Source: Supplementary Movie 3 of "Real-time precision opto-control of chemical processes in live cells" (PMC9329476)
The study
The authors build a laser-scanning microscope (real-time precision opto-control, RPOC) that reads an optical signal at each pixel and, when the signal meets a preset condition, switches on a second, control laser at that same pixel. A pixel where the control laser is on is called an active pixel (APX).

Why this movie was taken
It is part of the basic tests of the system on moving targets in living cells. It is a close view of one lipid droplet in a live MIA PaCa-2 pancreatic cancer cell; no drug or photoswitchable compound is mentioned for this test. Left: label-free stimulated Raman scattering (SRS) image at 2855 cm-1 (lipid CH2 stretching; brighter means more lipid signal). Right: the APXs chosen from that SRS signal during the same scan, shown bright on dark. The cyan (left) and yellow (right) lines are trajectories drawn by particle-tracking software, not structures in the cell. 100 frames, 2.2 s per frame; no clock or scale bar is shown.

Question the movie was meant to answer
How do the position and movement of the active pixels compare with those of the lipid droplet over time?

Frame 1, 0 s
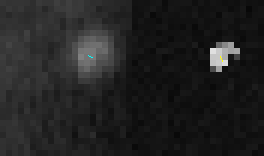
The system is a single lipid droplet in a live pancreatic cancer cell: a store of neutral lipids, mainly triacylglycerols and cholesteryl esters, wrapped in a phospholipid monolayer with associated proteins. Its densely packed acyl chains are rich in CH2 bonds, so the droplet outshines the fainter surroundings, where sparser membranes and some protein probably supply the signal. In other cells, droplets jiggle in the crowded cytoplasm and are sometimes hauled along microtubules by dynein and kinesin; this movie will show which behaviour this one follows. The experiment asks whether active pixels, chosen from the droplet's own Raman signal as the beam crosses it, stay with the droplet as it moves.

At the start the droplet is a compact, roughly round body whose signal fades gradually at its rim, partly because optical blur spreads its edge. The active pixels form one ragged patch matching its brightest lipid-rich part, leaving out the dim rim and, at this threshold, the surrounding cytoplasm. The patch is therefore smaller than the droplet's image and not its outline. Its grey levels probably reflect pixels active for only part of their dwell time. Both tracks are too short to reveal the kind of motion.

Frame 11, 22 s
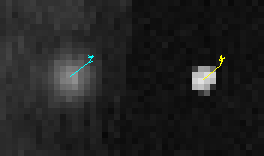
The droplet switches from confined jiggling to one abrupt displacement. Until 20 s it stays within a small region, its track folding back on itself, as expected for an organelle caged by cytoskeleton and neighbouring organelles and shaken by thermal and motor-driven forces; well-fed HeLa cells also keep their droplets confined in this way over minutes (PMC10582609). Between 20 and 22 s it then moves in one direction, ending about three-quarters of its width (measured at half brightness) from the middle of that region. In the wider companion recording of this field (Supplementary Movie 2), the host cell and its neighbours hold still during this jump, so the droplet moves within the cell rather than being carried by cell or stage. It lies just inside the cell edge and moves nearly parallel to it. A short motor-driven run along a microtubule could do this, but so could release from a tether or a local push from moving cytoplasm; one jump cannot separate these.

The droplet keeps its round form and lipid signal, so it has moved without visibly splitting or losing lipid. The active pixels make the same jump and still cover its bright centre. Their ragged outline changes between scans while the droplet stays round, probably because noise tips pixels near threshold on or off.

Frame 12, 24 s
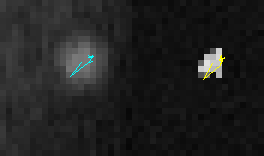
The droplet reverses: within one scan it travels most of the way back toward the region where it had jiggled, so the jump was a brief excursion rather than the start of a sustained run. The return covers about half a droplet width, runs beside the outward leg and stops about a quarter of a width short. Such a reversal argues against a simple one-way release from a tether. It would fit elastic recoil of a stretched cytoskeletal tether, or a switch between opposing motors: in COS1 cells droplets move both ways along microtubules, driven by kinesin-1 and dynein (PMC4976208). The host cell again stays put in the wider recording, so the reversal belongs to the droplet or its immediate surroundings. One position every 2.2 s with no scale bar cannot test motor speeds.

The droplet remains a single rounded lipid store. The active pixels reverse with it, by a nearly matching step, so selection follows a change of direction too. The new notch in their patch has no clear counterpart in the droplet and probably reflects near-threshold signal, not splitting.

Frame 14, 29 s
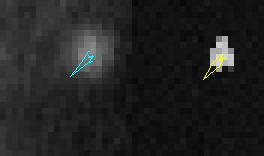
The droplet finishes its return and settles again, so the excursion was a nearly closed loop lasting only a few scans. Between 24 and 26 s it covers the remaining distance, about a third of its width, and is back inside the region where it had jiggled; it then hardly moves by 29 s.

Coming home and staying there suggests something still holds the droplet in place, and the shrinking steps would fit recoil in a viscoelastic cytoskeleton, where drag damps the return. Opposing motors could also carry it back, but would have to stop near the starting point. The host cell does not make a matching loop in the wider recording, so a reversible shift of the cell or stage does not explain it.

The droplet stays one rounded lipid store. The active pixels return and pause with it, their track closing the same loop, while their outline still changes during the pause, supporting threshold noise over a change in droplet shape.

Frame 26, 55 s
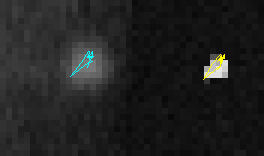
The droplet stays caged for about 25 s after its return, then shifts again at the end. From 29 to 51 s its track only thickens around the old site, with steps well below a fifth of its width, so the earlier loop did not free it. This long stay strengthens the idea that surrounding cytoskeleton, neighbouring organelles or a tether holds it there.

Between 51 and 55 s the droplet moves by about a quarter of its width, more than its recent jiggling but only about a third of the earlier jump, and toward roughly the same side. Its cage may yield more easily that way, or motors may be pulling again. The host cell shifts far less than this in the wider recording, so the step is probably the droplet's own, but one step cannot show whether an excursion is starting.

The droplet keeps its round form without obvious lipid loss. The active pixels stay, then shift with it. Their patch varies in area about three times as much as the droplet's size does, so their position follows the droplet better than their area reports its size.

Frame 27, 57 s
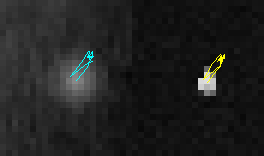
The droplet leaves its cage a second time, so the small shift at 55 s was the start of a new excursion. In one scan it moves about half its width further the same way, reaching about as far from its old site as in the first jump and ending close to that jump's far point.

Two outings along nearly the same line, both roughly parallel to the nearby cell edge, are harder to explain by random thermal kicks. They suggest a preferred path, perhaps a microtubule along which motors pull the droplet, or a softer gap in its cytoskeletal cage leading to a second resting place. The host cell again holds still in the wider recording, so this is not the cell or stage retracing a line. Whether the droplet recoils again or stays will help judge how strongly its old site holds it.

The droplet remains one rounded lipid store. The active pixels make a closely matching step and still cover its bright centre, though their patch becomes narrower without comparable droplet shrinkage.

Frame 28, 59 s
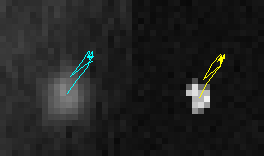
The droplet keeps going instead of recoiling, so its second excursion has become a directed run beyond the reach of the first. It moves another half width in almost the same direction, passing the earlier turning point and ending about one and a half times as far from its old site. This weakens the 57 s idea of a second resting place near that point.

Successive steps the same way, with no slowing over the last two scans, are unlikely for a caged particle shaken only by thermal kicks. They fit motors pulling along a microtubule, perhaps after a tether yielded. The rest of the host cell and most neighbouring cells do not shift with it in the wider recording, which excludes stage drift and movement of the whole cell; a local flow or push close to the droplet remains possible.

The droplet remains one rounded lipid store. The active pixels advance by nearly the same distance and direction, so selection keeps up across consecutive large steps. Their patch grows without matching droplet growth, again probably from near-threshold signal.

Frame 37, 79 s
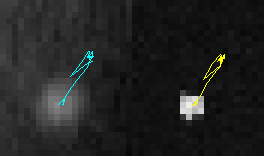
The droplet's run ends and it settles at a new site instead of recoiling. By 62 s it has moved only about a fifth of its width further, less than half its preceding step. It then only jiggles, with a small step back at 75 s that is undone by 79 s, too small to call a new run. It now sits about one and a half widths from its old site, twice as far as the first excursion reached, so whatever brought it home then has probably let go or rearranged.

Move, slow, then jiggle fits motors detaching or stalling, leaving the droplet caged by local cytoskeleton or neighbouring organelles. In starved HeLa cells, droplets likewise alternate between runs along microtubules and confined pauses, some of them at mitochondrial contacts (PMC10582609). So a second resting place does exist, beyond the point considered at 57 s. The host cell has not moved to match, so the new position is a real relocation within the cell.

The droplet stays a single rounded lipid store. The active pixels stop and jiggle with it, matching its net displacement closely despite a changing outline that briefly breaks in two at 77 s without a second droplet.

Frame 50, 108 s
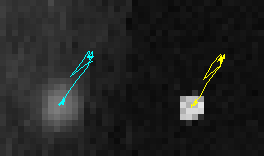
The droplet stays caged at its new site: from 79 to 108 s it only jiggles, mostly within about a sixth of its width of the centre, and its track thickens into a small knot at the end of the run without clearly heading back or onward. It has now been here for about 45 s, nearly twice as long as the pause between its two excursions, whereas the first excursion recoiled within a few seconds. A still-stretched elastic tether would probably have pulled it back by now, which strengthens the idea that the old restraint let go or rearranged and that local cytoskeleton or neighbouring organelles now hold it. Any attached motors are producing no net transport. The host cell stays in place to within a small fraction of this displacement in the wider recording, so the lasting shift is the droplet's own.

The droplet remains one rounded lipid store with no clear loss of signal. The active pixels jiggle in place with it, while their patch narrows around 88 to 92 s and then refills, again without matching droplet change.

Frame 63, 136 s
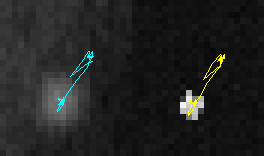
The droplet's new site proves able to hold it: the droplet makes a short excursion and comes back instead of resuming its run. By 112 s it lies about a third of its width further along the line of the earlier run, but one scan later most of this is undone and by 117 s it has returned; through 136 s it only jiggles, including slightly sideways. After more than 70 s here, this recovery supports a local cage of cytoskeleton or neighbouring organelles that yields slightly and pushes back, perhaps more easily along the old path. A brief motor pull followed by recoil would fit; so would a large random fluctuation. The host cell does not make the same movement.

The droplet remains one rounded lipid store. The active pixels make the same out-and-back step, then stay with it, although their patch becomes ragged at 117 and 136 s without matching droplet deformation. Because they are chosen from the same Raman signal, their agreement shows faithful targeting but does not independently confirm the droplet's smallest movements.

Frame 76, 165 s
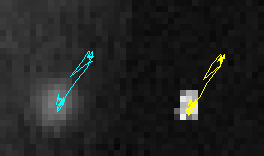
The droplet stays caged at its second site, now for more than 100 s, but tests the cage twice. Around 141 to 143 s it again steps outward along the line of the earlier run, by about a fifth of its width, and is back by 147 s, a smaller repeat of the 112 s excursion. This supports a cage that yields most easily along that line and pushes back, or brief motor pulls followed by recoil. From about 156 to 163 s it then sits slightly nearer its old site and slightly further in from the cell edge. By 165 s the backward part is undone but most of the sideways offset remains, so the cage may be remodelling slowly. Thermal and active shaking within cytoskeleton and crowded organelles would suffice for movements this small.

The droplet remains one rounded lipid store. Its peak signal has slipped by somewhat under a tenth since the start with little change in total signal, which points to a slight change of focus rather than lipid loss. The active pixels stay on its bright centre. At 143 s a few of them appear apart from the main patch, where signal between them dips just under threshold; the droplet shows no second body. The patch is tall at 161 s and lower again at 165 s, partly following the droplet's shift, with threshold noise probably adding the rest.

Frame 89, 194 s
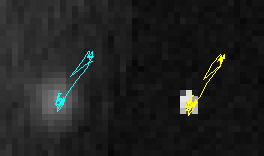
The droplet is still held at its second site, now for about 130 s, and its notable movement is one brief shift. After lying slightly outward along the run's line until 178 s, it edges back toward its original site by about a quarter of its width around 185 s, and by 194 s has recovered most of that, leaving a small extension at the edge of its track knot. Its larger excursions here have gone along that one line, in either direction, and each has reversed, so the droplet seems enclosed by surrounding cytoskeleton or organelles, most loosely along that line, rather than pulled steadily by a tether to its old site. It keeps the small inward offset from the cell edge noted at 165 s. Thermal and active shaking inside that cage would suffice; a weak motor pull cannot be ruled out, but the host cell does not shift to match.

The droplet remains one rounded lipid store. Its peak signal is now about a tenth below its start while the cytoplasm is unchanged, so slow defocus of this droplet is likelier than bleaching or marked lipid loss. The active pixels make the same small shift and return, but their patch swells at 180 s, turns ragged at 185 s and is compact by 189 s without comparable droplet change, again pointing to near-threshold signal.

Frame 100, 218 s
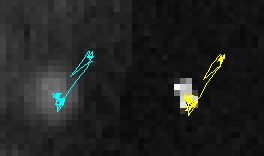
The droplet stays caged at its second site to the end, about 155 s after its run, but settles into a slightly different part of the cage. From about 196 s it lies a little nearer its old site, and from about 205 s it also creeps further sideways to the run's line, inward from the cell edge. Unlike earlier outward steps, this is not undone by 218 s, and it continues a slow sideways creep that has built up to about a quarter of its width over the last minute and a half. The confinement is therefore probably slowly remodelling, as expected of cytoskeleton and crowded organelles. The host cell drifts slightly over the same period, which may add to the backward part but not clearly to the sideways part.

The droplet remains one rounded lipid store. The active pixels shift with it, but their patch is broad at 198 s, shrinks at 213 s to about half that while the droplet's peak is at its dimmest, as small as it had been around 189 to 191 s, and partly refills as a bent shape by 218 s. That recovery argues against lipid loss and fits near-threshold signal, made more frequent by the droplet's slow loss of peak brightness. Across the movie, active pixels follow the droplet through jiggling, recoil and run to within a small fraction of its width, while their area reports its size poorly.

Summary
A lipid droplet stores neutral lipids inside a phospholipid monolayer. Its dense CH2 bonds give a strong Raman signal, from which the system selects active pixels during the same scan. This droplet, lying just inside the edge of its cell, alternates between confinement and short displacements. It jiggles until 20 s, jumps about three-quarters of its width by 22 s, and returns by 26 s. It stays near its original site until 51 s, then leaves along nearly the same line, slowing by 62 s about one and a half widths from the start. It remains there to 218 s, with small excursions along that line at 112, 141 to 143 and 185 s that all reverse, and a slow sideways creep that does not.

Cytoskeleton and crowded organelles probably confine it, and microtubule motors may have powered the run, but neither is visible. The wider companion recording of the same cells (Supplementary Movie 2) shows the host cell and field holding still during the jump and the run, so these are movements within the cell, not shifts of cell or stage. The droplet remains one rounded lipid store. Its peak signal falls by about a tenth but its total signal by only a few per cent, while the cytoplasm is steady; slight defocus is likelier than lipid loss.

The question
The movie answers the positional question clearly for this droplet. The active pixels reproduce its jiggling, closed excursion (20–26 s), run (51–62 s) and later confinement, with matching net displacement. Their centre keeps a constant small offset, well under a tenth of the droplet's width, and otherwise departs from the droplet's by about a tenth at most. The 22, 29 and 59 s frames show this best. They mark the droplet's bright centre, and their area reports its size poorly: it varies about three times as much as the droplet's size, roughly halves between 198 and 213 s, and breaks in two at 77, 143 and 187 s with no second droplet present.

The answer is partial for targeting more broadly. Both tracks derive from the same Raman signal, so they are not independent. Movement faster than 2.2 s is unresolved, and neither control-laser delivery nor a chemical effect is shown.

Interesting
First, the droplet leaves twice along nearly the same line, recoiling once and continuing once, and later yields along that line again. The line runs almost parallel to the nearby cell edge. This could mean a microtubule track with competing motors, or a soft path through the cytoplasm. In COS1 cells microtubules run mainly radially and droplets move both ways on them (PMC4976208), so a track along the edge would be worth checking. Confidence is high in the shared path and low in its cause. Faster imaging with labelled microtubules, and nocodazole or dynein inhibition, would test it.

Second, the droplet stays at its new site for about 155 s without recoiling to the old one. An initial restraint may have released or remodelled, or another organelle may have captured the droplet; in starved HeLa cells, mitochondrial contacts interrupt droplet runs (PMC10582609). Confidence is high in the lasting shift, since the host cell did not move with it, but low in the mechanism. Imaging actin, ER and mitochondria alongside it would help.

Third, the droplet's track is broader at the second site, but over equal short windows it jiggles about as much as at the first; the extra breadth comes from brief excursions and slow creep inward from the cell edge. This suggests a cage that remodels rather than a consistently softer one. Confidence is moderate in the creep and low in its cause. Comparing equal windows across many droplets, with immobile beads to measure localisation error, would test this.

